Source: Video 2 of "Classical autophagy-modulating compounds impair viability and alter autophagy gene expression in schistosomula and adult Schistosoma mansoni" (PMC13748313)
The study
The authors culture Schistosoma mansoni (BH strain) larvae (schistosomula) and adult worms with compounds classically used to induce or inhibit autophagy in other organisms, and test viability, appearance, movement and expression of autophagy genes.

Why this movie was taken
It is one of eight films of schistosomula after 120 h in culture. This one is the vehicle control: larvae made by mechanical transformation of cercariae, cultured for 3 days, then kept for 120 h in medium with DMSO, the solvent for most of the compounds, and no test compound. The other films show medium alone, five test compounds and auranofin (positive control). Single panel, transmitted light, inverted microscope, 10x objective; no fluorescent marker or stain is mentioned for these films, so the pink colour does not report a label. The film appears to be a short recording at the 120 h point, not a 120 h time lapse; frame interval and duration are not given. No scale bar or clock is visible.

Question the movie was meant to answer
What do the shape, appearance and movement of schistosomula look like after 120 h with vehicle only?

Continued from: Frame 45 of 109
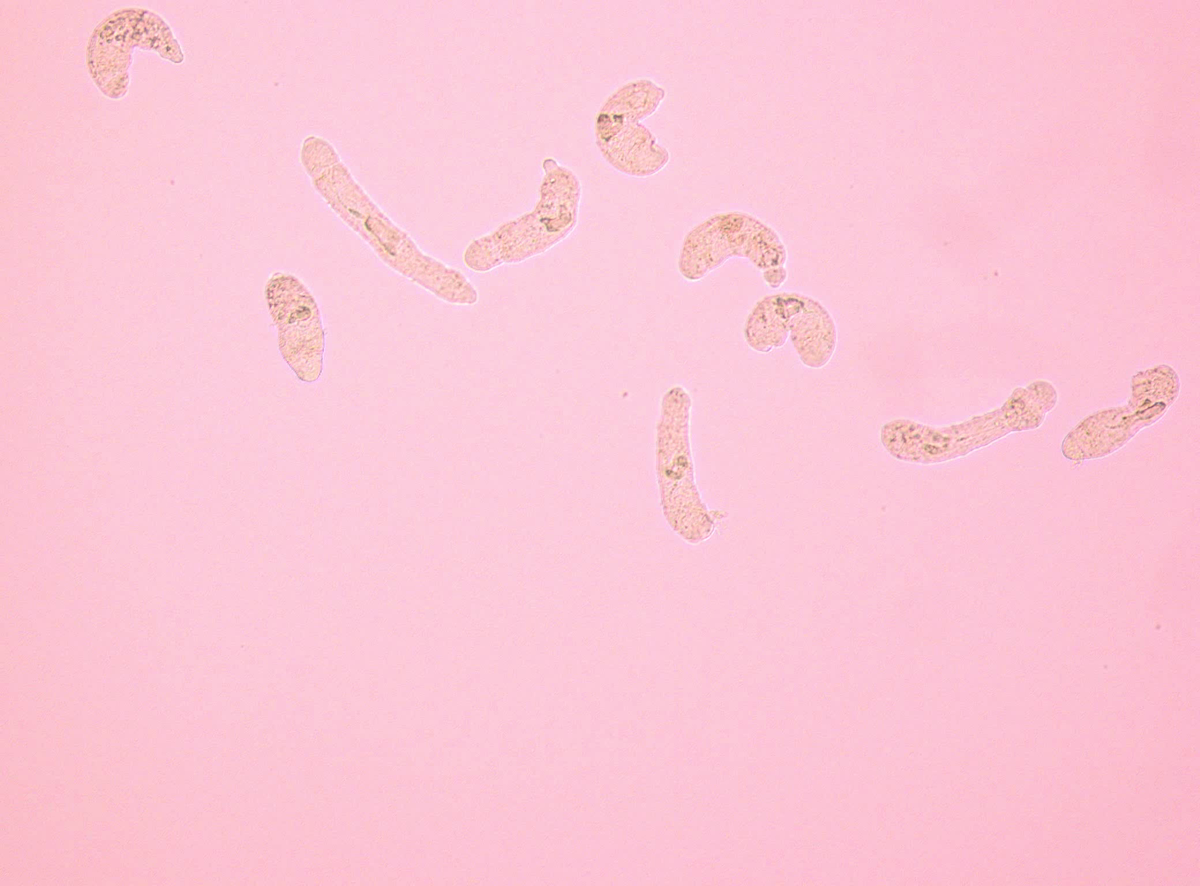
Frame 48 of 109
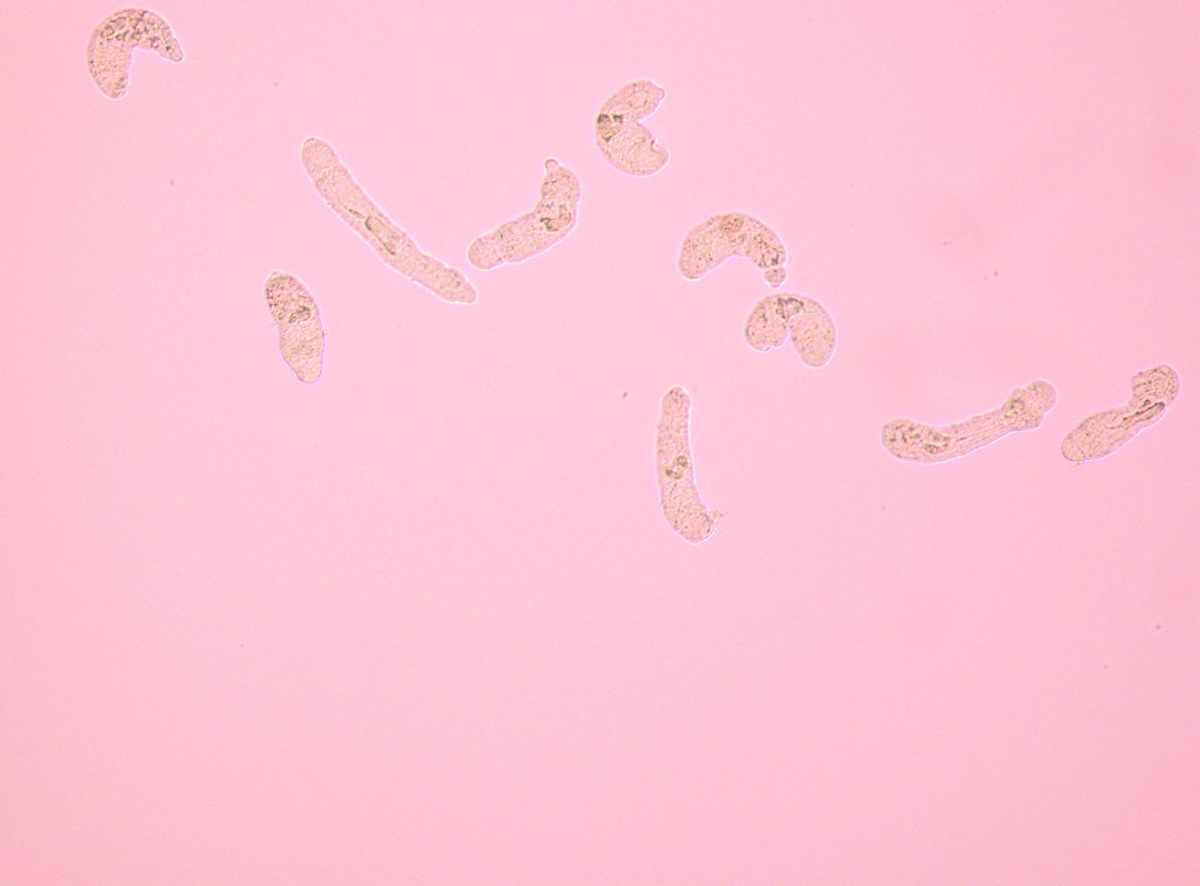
The stout schistosomulum is still slowly reeling in its extended arm, now with a difference in muscle tone along that arm. Its tip withdraws a little further in small, steady steps, by roughly 3% of body length. The trunk just behind fills out into broader shoulders, leaving the rounded tip as a more distinct knob. Longitudinal muscle is probably shortening the arm while its fluid-rich tissue bulges sideways, with some circular tone remaining at the knob's base. Passive wrinkling of the wall as it shortens could also mark off the knob. The opposite nub and gut-bearing bend stay in place, so the recoil remains local.

The long larva keeps its mild waist and end position even as the gap to its neighbour widens slightly, and the leftmost spindle holds. The remaining larvae show no clear change, so activity in the vehicle group remains slow and uneven, with intact body outlines.

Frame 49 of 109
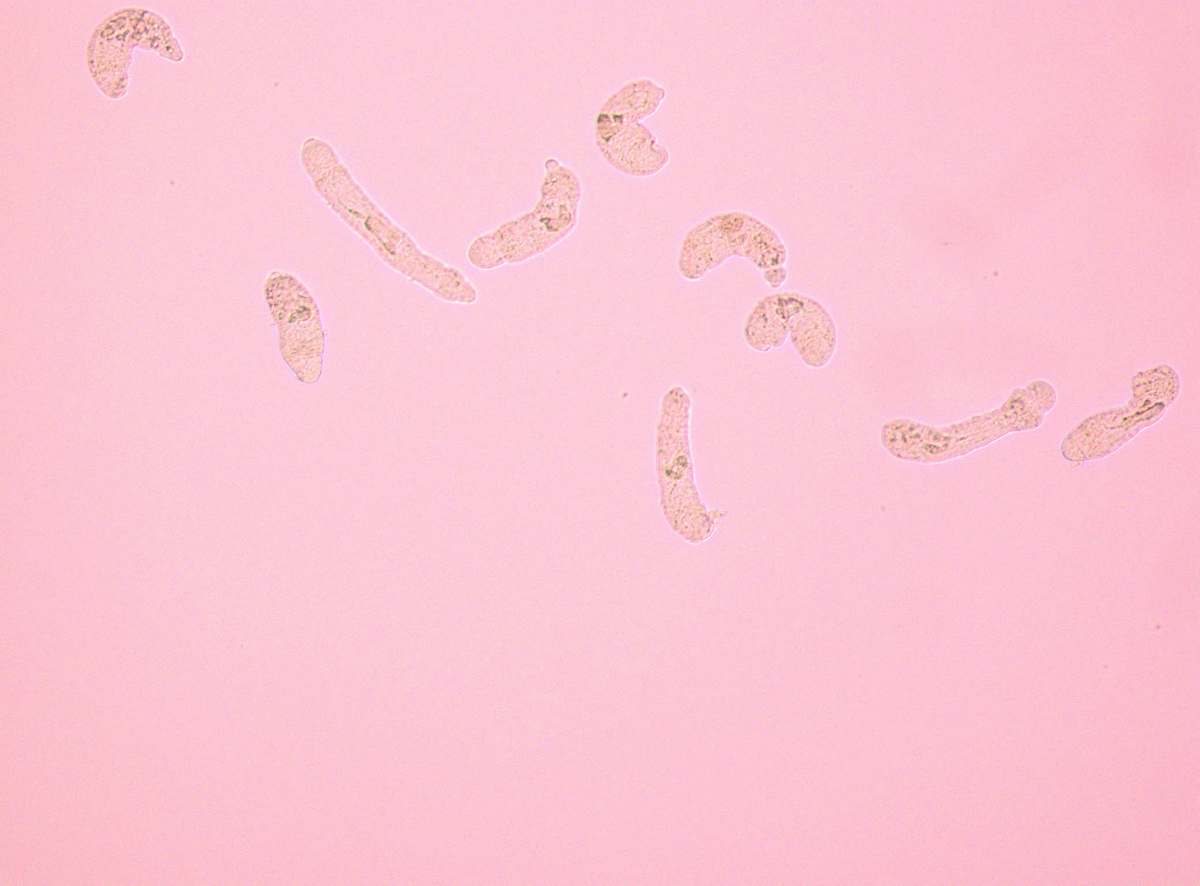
The schistosomula did not visibly change shape over this single-frame step, so their wall muscles are holding posture or moving too slowly to register between neighbouring frames. The stout larva keeps its rounded knob and shoulders without measurable further recoil, and the long larva and leftmost spindle hold too.

The two larvae farthest right show how uneven a resting posture can be: one keeps a slim trunk between two swollen ends, and its neighbour keeps a sharp notch beside its dark gut region. Sustained local circular tone could maintain the slim trunk, with one-sided longitudinal tone holding the notch, but a relaxed body could also stay in these shapes, and one step cannot separate the two. Their margins remain continuous apart from a small wisp at the rightmost larva's lower end, either debris or surface material. This brief stillness says nothing against viability, given the contractions already seen in other larvae.

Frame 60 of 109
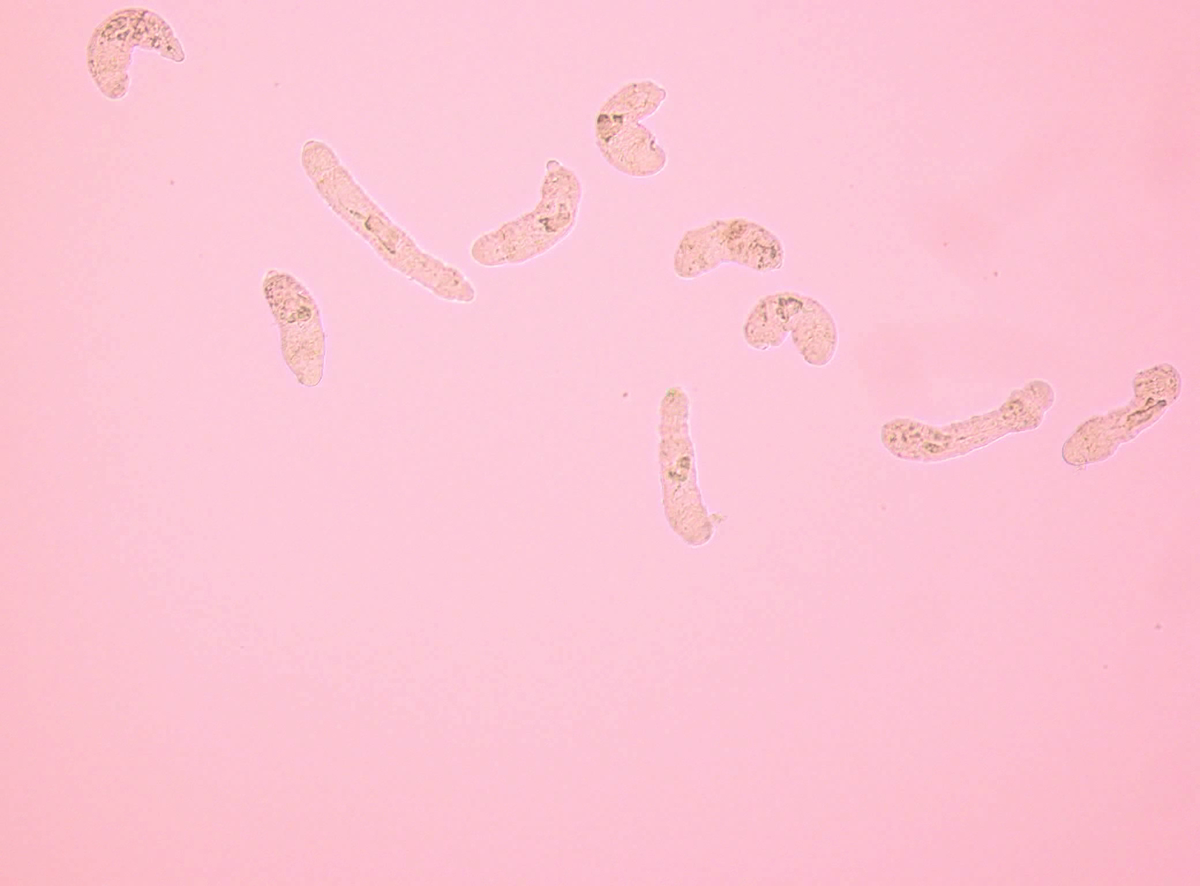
A folded schistosomulum that had mostly held its posture now contracts, so its earlier stillness was a pause, not paralysis. The arched larva draws in the small nub on its darker, gut-bearing arm, the end facing its folded neighbour, mostly over the first half of the interval, leaving a blunt end and a wider gap between the two animals. The arch then shortens by about a tenth and flattens slightly, and its outer margin becomes bumpier. Longitudinal muscle probably pulls in the tip and trunk, buckling the flexible tegument; if the nub is the head end, head-organ retractors could add to the pull.

The stout larva's knob merges into a smooth taper, so the constriction behind it was reversible, as expected if local circular tone eased or wall wrinkles smoothed out. The rightmost larva also changes: its one-sided notch opens into a two-sided waist and it lengthens by a few percent, consistent with circular contraction beside the gut region. Late on, the tufted larva becomes slimmer and slightly straighter, consistent with mild circular contraction, and its tuft stays attached. The leftmost spindle gains a faint waist. Activity thus extends to more of the vehicle-treated larvae, still without clear crawling.

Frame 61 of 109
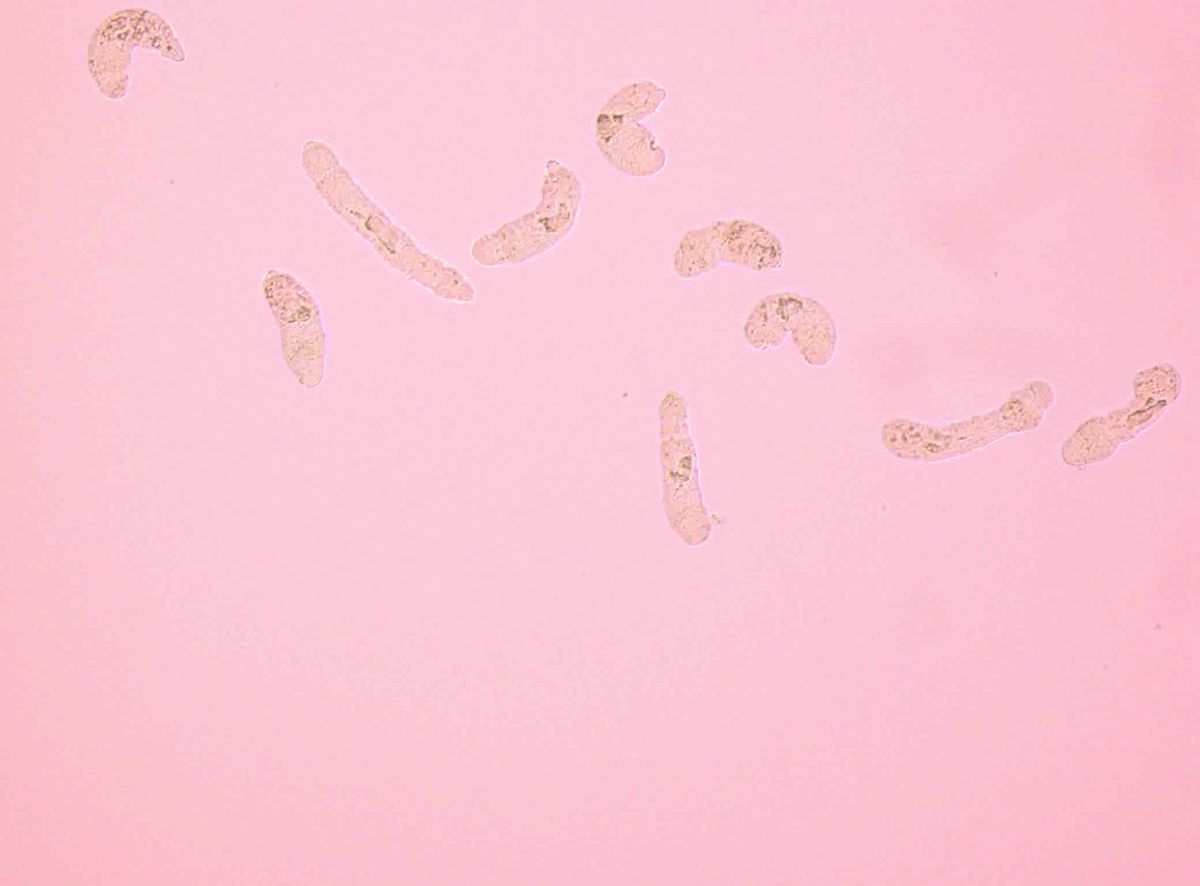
The schistosomula show no clear new contraction over this single-frame step, so nearly all are holding posture or moving too slowly to register. The arched larva keeps its blunt, drawn-in end and bumpy outer margin. Its retraction is therefore not springing back at once, which fits either sustained longitudinal muscle tone or a relaxed body that simply stays where it was pulled.

The tufted larva is the only possible exception. Its narrow free end appears to draw in and tilt by about 2% of body length, while its tufted end and gut region stay put. A small local longitudinal contraction could do this, continuing the reshaping that began late in the last interval, but the shift is close to the limit of detection. The finer change in the larvae's surface texture comes from image compression and says nothing about the tegument. The tuft remains attached.

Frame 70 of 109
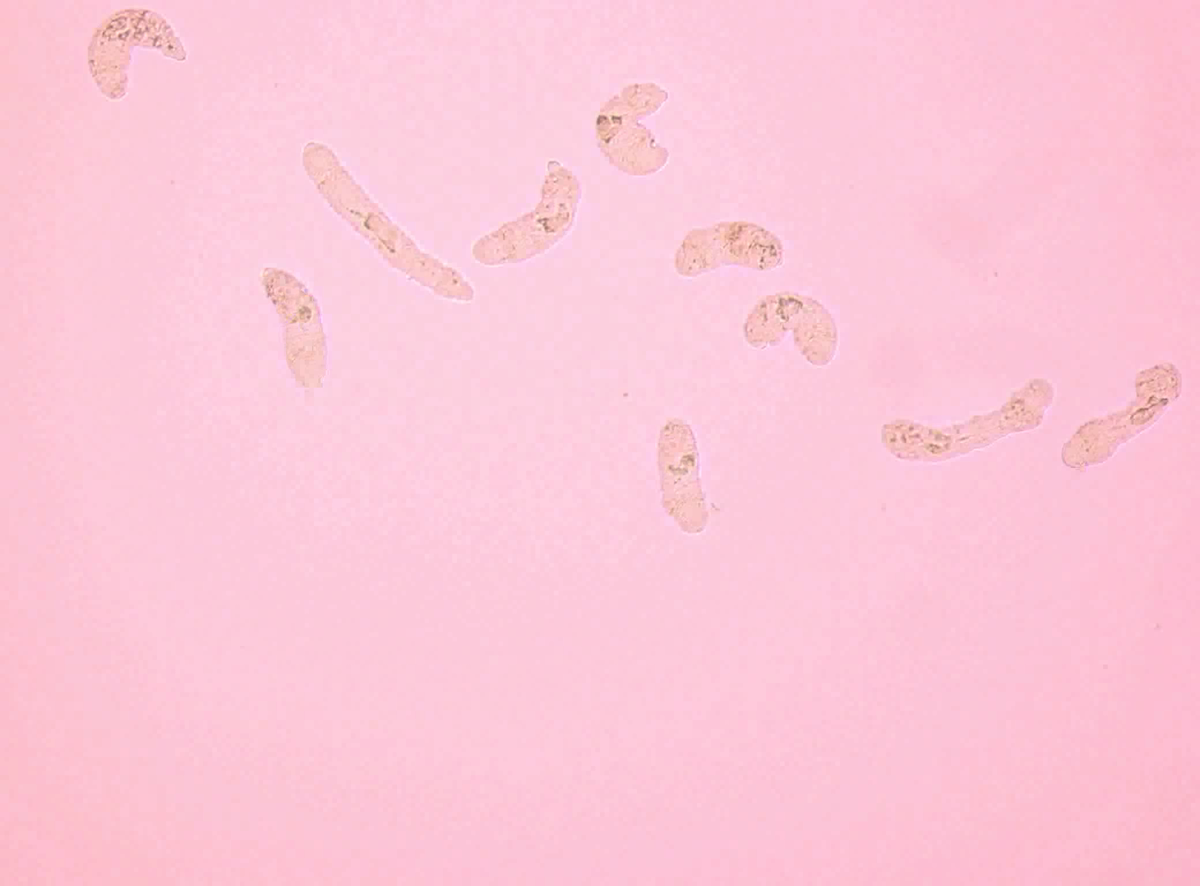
The tufted schistosomulum now makes a strong longitudinal contraction, one of the largest shape changes so far, which confirms that the tiny draw-in at its free end was the start of a real movement. The larva shortens by roughly a quarter, mostly in the first two-thirds of the interval, then holds nearly still. Both ends pull toward the mid-body, the free end more than twice as far, and its narrow taper fills out into a broad, rounded end. Longitudinal muscle probably shortens the body while circular muscle at the free end relaxes, letting displaced tissue widen it. The gut region is compressed with the trunk, and the tuft travels with its end, so it is attached, whatever its origin.

The leftmost spindle deepens its waist and bends slightly, consistent with mild local circular and one-sided longitudinal tone. At the very end, the uppermost central C-shaped larva appears to dent the outer margin of its upper arm, which would fit a small local contraction there, although heavy compression blurs its outline. The others mostly hold posture, so strong contractions remain intermittent and individual.

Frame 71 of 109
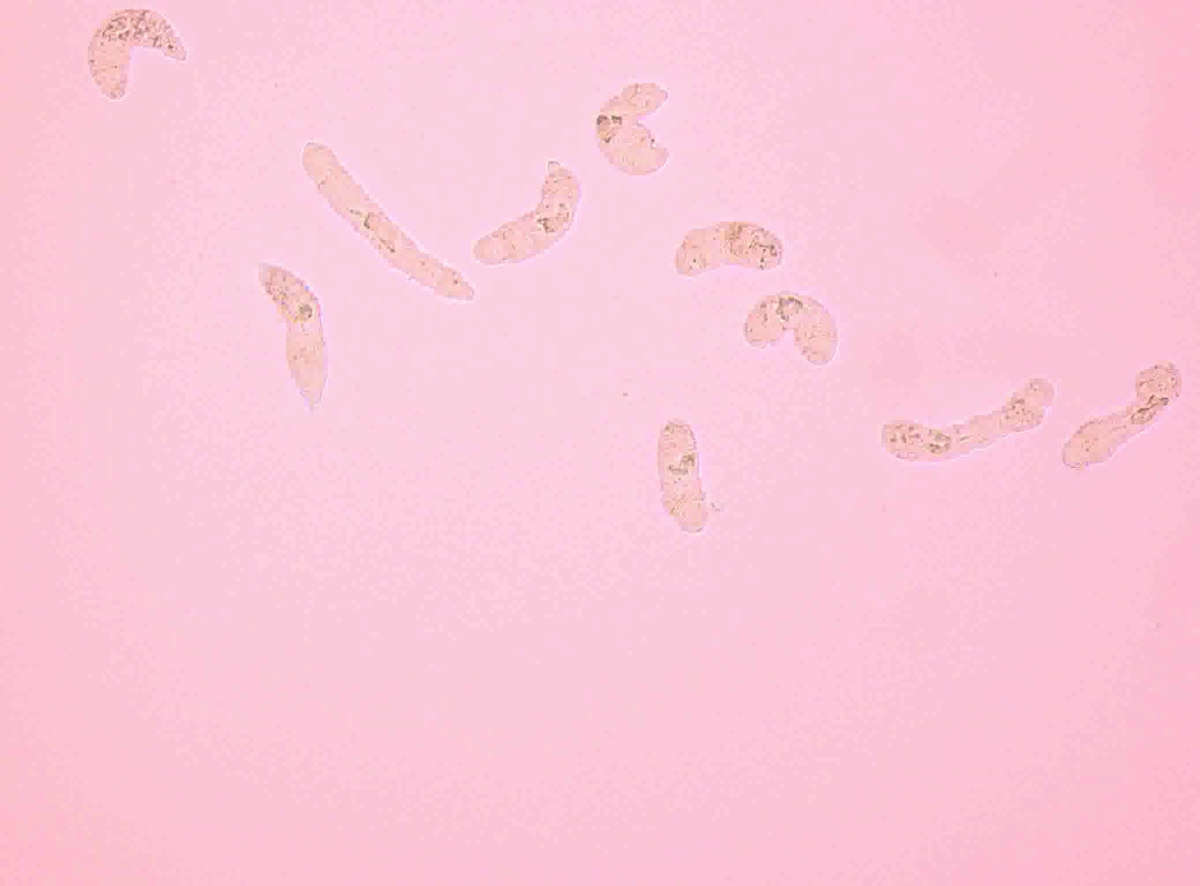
The leftmost schistosomulum comes out of its shortened state, so its long hold as a compact spindle was reversible and not a fixed contracture. Its blunt lower end is now drawn out into a tapered point and its upper end is slightly narrower and further out, making the larva longer by roughly 15%. The waist and gut region stay almost in place, so the lengthening is mainly at the ends. Circular muscle there probably contracts while longitudinal muscle relaxes, pushing tissue outward. Compression refreshes the image at this frame, so the extension may have built up over several frames and its apparent abruptness should not be read as a twitch.

The tufted larva keeps its shortened, broad-ended shape without rebounding, consistent with sustained longitudinal tone or a relaxed body that stays where it was pulled. The remaining larvae show no clear change in posture.

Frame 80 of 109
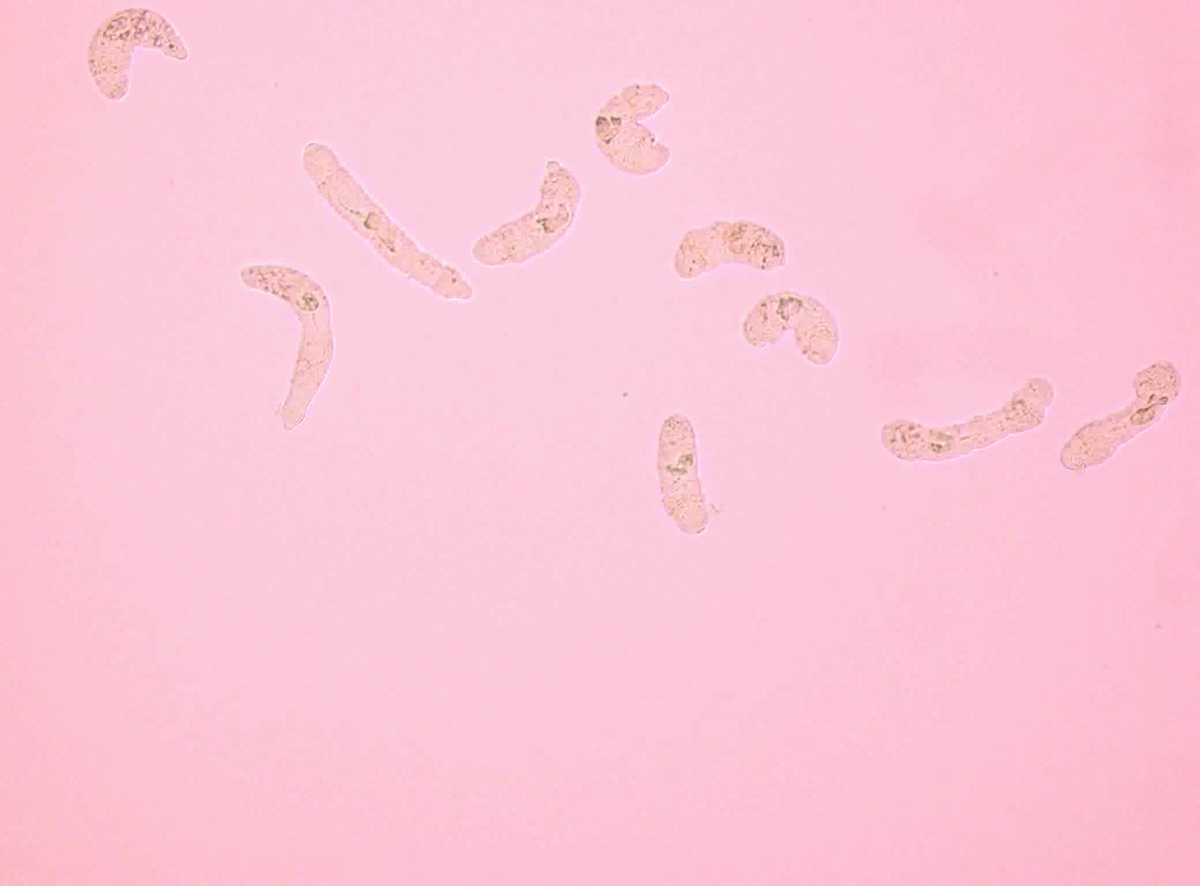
The leftmost schistosomulum follows its release from the compact spindle with a strong extension, so its wall muscles can still drive a large change after a long hold. It lengthens by roughly a third, mostly early in the interval, as the stubby lower half draws out into a slim trunk and the old waist disappears. Circular contraction there, with longitudinal relaxation, probably pushes tissue toward both ends. The upper half also swings outward, sharpening the bend beside the dark gut region, which fits stronger longitudinal tone on the inner side. The growth then stalls and the thin lower tip becomes rounded, probably as its circular tone eases. The gut-bearing bend barely shifts, so the larva reaches outward without crawling.

The tufted larva narrows and extends its broad free end slightly, by about 5% of body length, an early sign that its contraction may be reversing. The other larvae mostly hold posture.

